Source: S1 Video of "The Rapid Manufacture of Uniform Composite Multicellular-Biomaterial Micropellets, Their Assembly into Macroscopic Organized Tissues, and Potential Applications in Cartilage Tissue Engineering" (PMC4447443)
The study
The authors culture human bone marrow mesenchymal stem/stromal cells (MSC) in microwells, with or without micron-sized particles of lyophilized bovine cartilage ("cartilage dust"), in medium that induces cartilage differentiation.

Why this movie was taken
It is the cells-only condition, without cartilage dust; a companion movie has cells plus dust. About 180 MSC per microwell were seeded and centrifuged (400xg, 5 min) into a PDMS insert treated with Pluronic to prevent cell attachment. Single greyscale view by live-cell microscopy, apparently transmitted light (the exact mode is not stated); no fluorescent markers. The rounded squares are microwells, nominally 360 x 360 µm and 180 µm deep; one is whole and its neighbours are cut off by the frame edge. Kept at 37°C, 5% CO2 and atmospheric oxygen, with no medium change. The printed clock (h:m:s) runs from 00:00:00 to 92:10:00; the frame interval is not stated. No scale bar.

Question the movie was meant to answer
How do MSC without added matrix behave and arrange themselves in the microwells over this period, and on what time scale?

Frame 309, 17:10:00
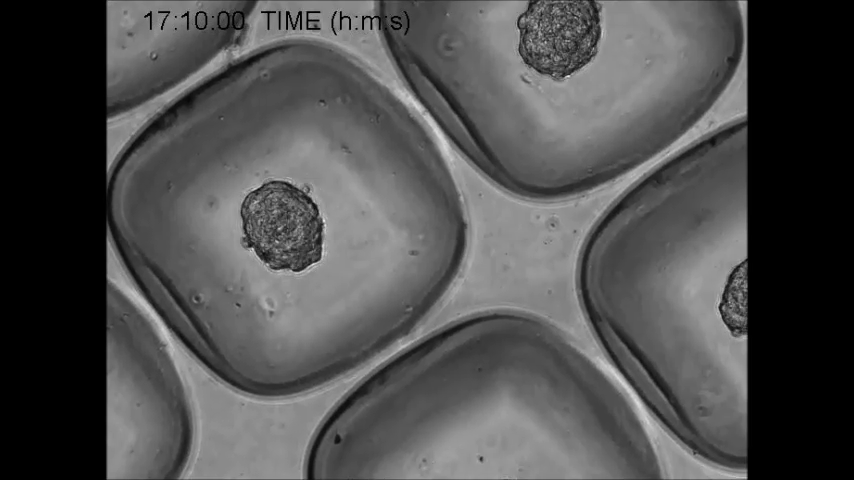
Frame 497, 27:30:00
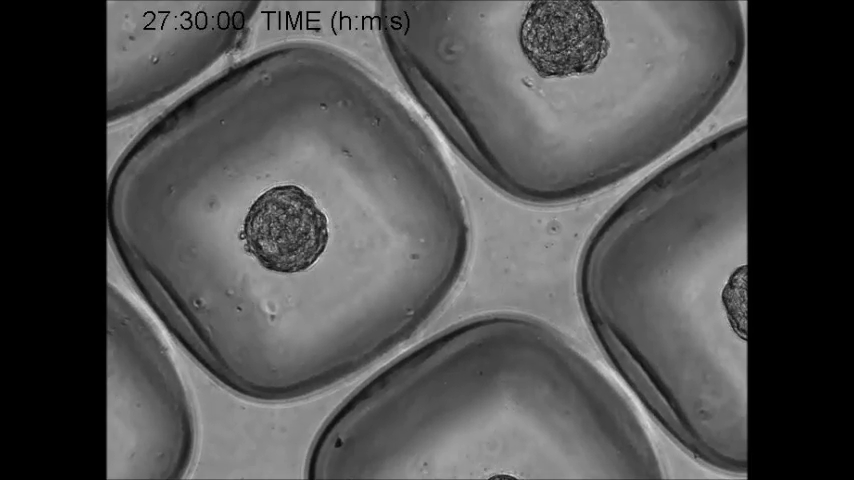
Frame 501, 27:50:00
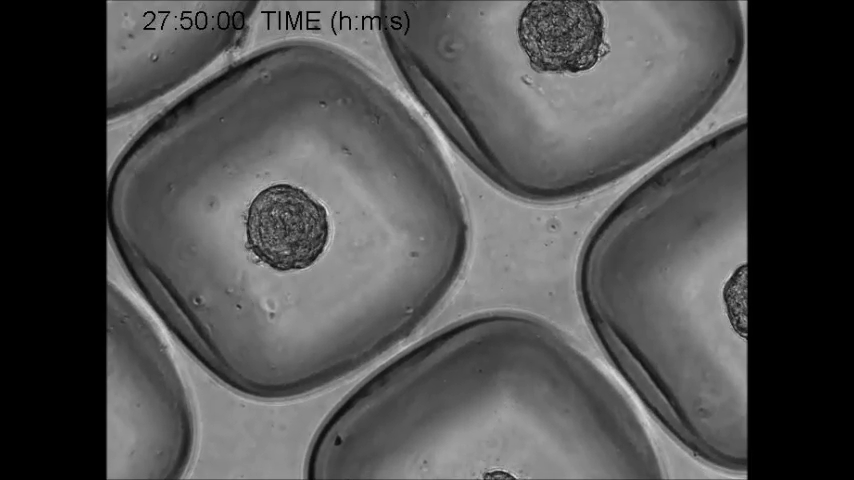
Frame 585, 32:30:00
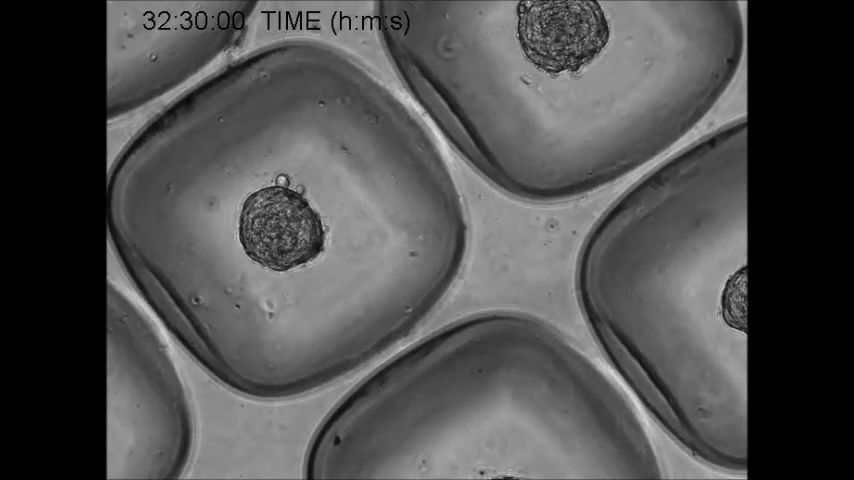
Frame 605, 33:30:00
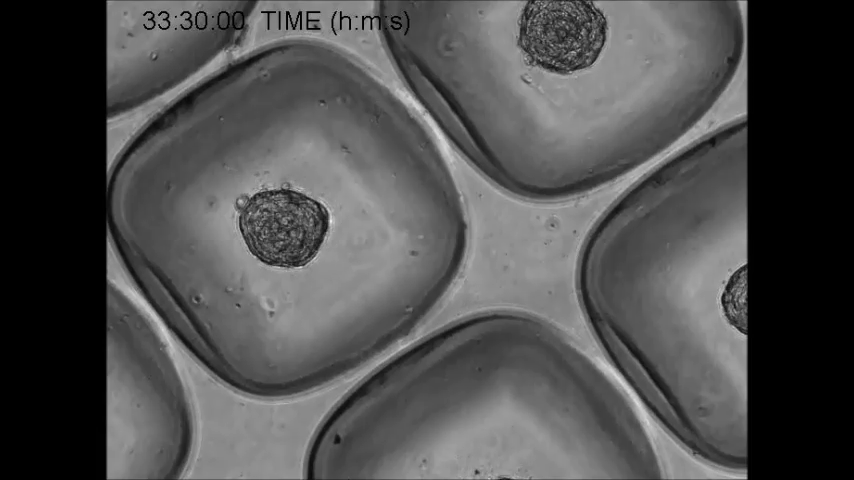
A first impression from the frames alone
Scaffold-free MSC aggregate rotates as one body in long runs, pauses and reverses direction. Seen: after compaction the margin and its attached round bodies turn together. A turn of about 75° clockwise occurs at 13:20-14:00. Counterclockwise runs follow at 20:10-23:10 (about half a turn), 35:00-35:50 (about 110°) and 39:10-45:20 (about half a turn). A long clockwise phase then runs, with slowing, to about 72:40, before shorter back-and-forth turns up to 92:00. The background does not predict this in non-adhesive wells. Known: spheroids of other cell types embedded in matrix can rotate through collective migration. Inference: weak, switching traction at the base, or cells circulating in the surface layer, could supply torque without a matrix to grip. The reversals make a steady fluid current unlikely, but variable flow or passive rolling remains possible.

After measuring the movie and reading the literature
Stem-cell clumps jitter around in their wells
In two movies, all four measurable balls of human bone marrow stem cells resting in non-stick cups turned back and forth on the spot as bodies for days, with a sense of turning that was mostly forgotten within about half an hour; what drives the turning was not tested.

The cause of the turning is untested: there are no fixed aggregates, tracer beads or inhibitors in these data.

What is seen is firm. Four of four measurable clumps, two without and two with cartilage dust, turn in the plane of the image. In the whole well I recovered all six of the first reader's phases with the right sense: +79, -196, -118, -179, +377 and -109 degrees. Synthetic rotations are recovered to 1 degree and the static well floor gives a median of zero. Inner and outer parts turn together in three of three clumps tested, so this is a body turning, not a changing outline or a surface layer sliding over a still core. The main clump stays within about 2 px and mainly spins in place, though slow rolling is not excluded. It already turns at 2-5 h; the dust clumps start only after rounding.

What does not hold is the picture of long runs. Successive 10-min steps share direction slightly in the main clump (149 of 263) and clearly in one dust clump (100 of 144), but at 30 and 60 min none of the four keeps its sense. Against a null that keeps 30-min memory, the main clump's largest 3-h and 12-h turns are not exceptional, though borderline (p 0.095 and 0.058). Its truncated neighbour does exceed it (p 0.038 and 0.005), but with 61 of 482 steps failed. So a slow drift is possible.

Who supplies the torque? Neighbours turn the same way in 113 of 228 and 69 of 150 joint steps, which is chance or less, and turning does not grow with stage displacement. Against me, the hourly amount of turning is weakly shared between neighbours (0.19, p 0.09; 0.25, p 0.026), and the slower turning of larger bodies fits any random torque. The jitter is about 20-50 times a hand estimate of thermal rotation. I favour uncoordinated pushes by surface cells, as outlines deform strongly during turns, at 0.55, with passive agitation at 0.33.

The source paper says the micropellet 'rolls around the microwell' and links this to dust uptake, without measuring it. New here are the angle trace, the spin in place, the short memory and its occurrence without dust. Epithelial colonies rotate persistently and choanoflagellate colonies walk randomly by summed uncoordinated torques. I found no measured case in mesenchymal spheroids, but the search was limited. A modest finding.

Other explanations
1. Passive agitation (stage starts, vibration, convection): 0.33. For: the weak shared hourly amount, short memory, faster turning in smaller bodies; onset after rounding fits loss of contact. Against: no shared direction, no dependence on stage displacement. Stage displacement in the image is only a proxy for acceleration, and well-specific eddies are not excluded; floor specks stay put, no mobile tracer seen.
2. Coherent collective rotation with real runs, as in epithelial colonies: 0.09. For: m1B exceeds the block null (p 0.005 at 12 h), m1A is borderline (0.058), MSD per lag in m1A rises 152 to 380 deg2. Against: no sign memory at 30-60 min in 0 of 4. m1B is truncated and 61 of 482 steps failed.
3. Surface layer circulating round a still core: 0.02. Against: inner and outer bands agree in 3 of 3 tested aggregates. Transmitted light mixes depths.
4. Outline change or tracking artefact: 0.01. Against: interior texture, synthetic test and static-floor control.
Pure thermal rotation, by hand estimate a few degrees rms per 10 min, contributes but is too small.

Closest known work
Nearest: PMC4447443 (source, opened by passages): says these micropellets roll. Left as new: angle against time, mostly spin in place, memory of 10-20 min, no shared direction between neighbours, and occurrence without dust.
PMC9943890 (passages opened): T84 epithelial colonies turn like discs; differs: adherent 2D, persistent in one direction.
PMC7616083 (passages opened): choanoflagellate 'aggregate random walkers', net torque from uncorrelated cells; differs: flagellate swimmers, cause known there, untested here.
PMC6023212, PMC4550660, PMC5397247 (searched by words): microwell spheroids; no passage on spheroid turning returned.
Matrix-grown mammary acini rotation (Tanner 2012, Wang 2013): from memory; both ids tried were not in the open collection, a lead only. Ten searches gave no measured rotation of MSC spheroids in non-adhesive wells; the search matches titles and abstracts only.

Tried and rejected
First crop missed the aggregate (corrected). First segmentation failed (replaced). No duplicate kept frames (smallest difference 0.9). Drift of a few px, removed by centring. A check stopped on a coding error; rerun as a check. My first submission called neighbours independent and omitted that m2B keeps its sense at 10 min (same-sign 0.646 against null 0.561) and that the total range of m1A, m1B and m2A sits at the 98th-100th percentile of permuted steps (that null keeps net bias); checks add these. Step size correlates weakly with centroid step (0.13, 0.24), as both shape change and kicks would give. Thermal figure and pixel scale are hand estimates.

